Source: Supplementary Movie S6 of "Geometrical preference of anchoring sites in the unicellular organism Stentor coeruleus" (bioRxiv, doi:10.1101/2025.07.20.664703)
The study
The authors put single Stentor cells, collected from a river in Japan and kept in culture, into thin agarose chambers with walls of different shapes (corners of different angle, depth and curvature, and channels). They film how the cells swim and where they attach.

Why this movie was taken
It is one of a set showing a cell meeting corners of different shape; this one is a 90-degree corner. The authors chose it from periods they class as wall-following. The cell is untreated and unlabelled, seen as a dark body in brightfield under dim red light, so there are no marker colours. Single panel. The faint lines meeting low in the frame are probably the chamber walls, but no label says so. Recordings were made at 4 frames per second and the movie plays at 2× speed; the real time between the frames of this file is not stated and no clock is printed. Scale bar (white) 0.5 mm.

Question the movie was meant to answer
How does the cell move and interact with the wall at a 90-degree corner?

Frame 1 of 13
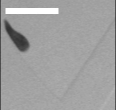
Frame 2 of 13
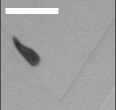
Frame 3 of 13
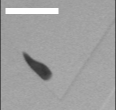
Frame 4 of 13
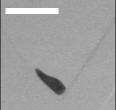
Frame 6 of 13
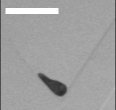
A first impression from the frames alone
Outward tilt stays the same although the presumed oral landmark changes side, so a body-fixed oral asymmetry is a poor explanation of the tilt. Seen: the wall lies on the same hand of the cell before and after the left turn. On both walls the straight flank lies on the wall and the axis points some 5-10 degrees into the chamber. The notes also place the darkest anterior region toward the chamber on approach and toward the wall afterwards. Inference: if that region is the oral pouch and has really changed side, a thrust asymmetry tied to the oral apparatus should have changed sign, yet the tilt did not. A simpler geometric reading is that a tapered body lying flank-flush on a surface has its midline tilted outward by about half its taper angle, roughly 10 degrees for this outline. The straight flank would then be set by the wall rather than be a fixed feature of the cell. What still needs explaining is why a cell pointing outward does not leave: wall attraction, near-wall flow or steering. This conflicts with the earlier suggestion that a tilted oral apparatus sets the tilt.

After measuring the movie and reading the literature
Outward tilt is real; oral side-switch is unproven
One Stentor sliding round a right-angle corner points its nose about 8-11 degrees away from each wall, but the dark front spot said to have changed sides only moves from about the midline to the wall side, so this movie cannot be used against a body-fixed oral asymmetry.

The first reader said that a Stentor rounding a 90-degree corner keeps its outward tilt while its presumed oral landmark changes side, so oral asymmetry explains the tilt poorly. The decisive test, scoring the oral side from the membranellar band, cannot be run: the cell is 12 x 37 pixels. What can be measured supports the tilt and not the argument.

Tilt. The wall is on the cell's right before and after the turn. The long axis points outward in 7 of 7 wall frames: 10-11 degrees in frames 1-4 against the local tangent of the curved first wall, 8-9 degrees in frames 11-13 on the straight second wall. The wall flank is flush on wall 2 but lifted by 4-6 degrees on wall 1, and it is not straight in frames 7-10.

Landmark. The dark spot lies at most 1 pixel to the chamber side in frames 1-4 and 1.7-2.9 pixels to the wall side in frames 11-13, whatever smoothing is used. It moves from middle to edge, from impact onward. In the paper's Fig. S6A a free cell's oral pouch makes a similar shift within 250 ms while the flat ventral side stays on the same side. A partial roll or bend is therefore enough, though this is inferred. Three measurements leave room for more: the front margin's slope reverses sign, the outline after the corner is nearly symmetric, and in frame 13 it matches the earlier outline no better than its mirror image. A true switch is unlikely but not excluded.

Logic. In the paper the oral angle is measured against the body axis and supplies torque toward the wall, balanced by contact and near-wall flow. It is not offered as the cause of the body-wall angle. The same torque is the paper's answer to why the cell stays.

Taper. On wall 2, half-taper is 6-7 degrees against a tilt of 8-9. In S3, S5, S7 and S8 tilt exceeds half-taper by 3-5 degrees. Segment medians rank with taper (rho 0.89, n=7) and not with flatness asymmetry (0.04), but frames within S3 do the opposite (0.22 against 0.53). The cause is open.

Other movies. Tilt is mostly outward in 4 of 5 others; S9 goes against it (5/10 and 0/5 frames outward). The spot was not tested there.

Known. Paramecium slides at 8.9 degrees. The body-wall angle of Stentor is not plotted in the source figures I viewed (3, 5, 6, S6, S9, S10). This is a modest measurement, not a conflict with the model.

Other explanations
(a) Spot is contraction or shading at impact, not the pouch (about 25%). For: it darkens at frames 5-7 and the cell shortens from about 37 to 33 px. Against: a faint spot is already there in frames 2-4.
(b) Oral side really switched (about 15%). For: front-margin slope changes sign, frame 13 outline does not prefer direct over mirrored, 250 ms sampling can hide a roll. Against: the spot starts near the midline, and frames 11-12 still prefer the unmirrored outline.
These are about the spot. About the tilt:
(c) Half-taper geometry, in part. For: on wall 2, half-taper is about 7 deg (6) against tilt 8-9; segment medians rank with taper (rho 0.89, n=7 segments) and not with flatness asymmetry (rho 0.04). Against: in S3, S5, S7 and S8 median tilt exceeds median half-taper by about 3-5 deg; frame by frame S3 follows taper weakly (rho 0.22) and flatness asymmetry better (rho 0.53; pooled 0.39 against 0.50, 100 correlated frames). The two levels disagree, so neither cause is decided.
(d) Tilt from wall curvature: rejected, wall 2 is straight (56.2-56.9 deg).

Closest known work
Nearest opened: PMC6284593 (passages): Paramecium slides on glass at a steady body-wall angle of 8.9 +/- 0.2 deg (n=244), explained by shape plus stalled cilia. Same: a steady small body-wall angle. Different: organism and mechanism; its positive angles appear to mean nose toward the wall (my reading), here the nose points away. Left as new: only the outward angle of Stentor in a few clips. PMC9663998 (passages): same group, Stentor adhesion in crescent chambers; no body-wall tilt in the passages returned. PMC10206458 (passages): Paramecium slides along pillars and leaves tangentially; no taper or oral-side test in those passages. PMC5832702 (not opened): Tetrahymena escaping a dead end mostly by hydrodynamics.

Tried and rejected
Wall-curvature artefact: rejected. 'Outline never flips, wall flank always straighter': my own earlier statement, withdrawn after the flank and mirror tests (frames 7-10 and 13 go against it). Front-margin slope as oral plane: ambiguous and confounded by impact. A check right-flank values for frames 1 and 13 were contaminated by the image border; redone in a check. A size filter lost the small cells of S8/S9; fixed in a check. S3 result holds at three thresholds. Movies S1, S2, S4, S10, S11 not opened (limit of five).

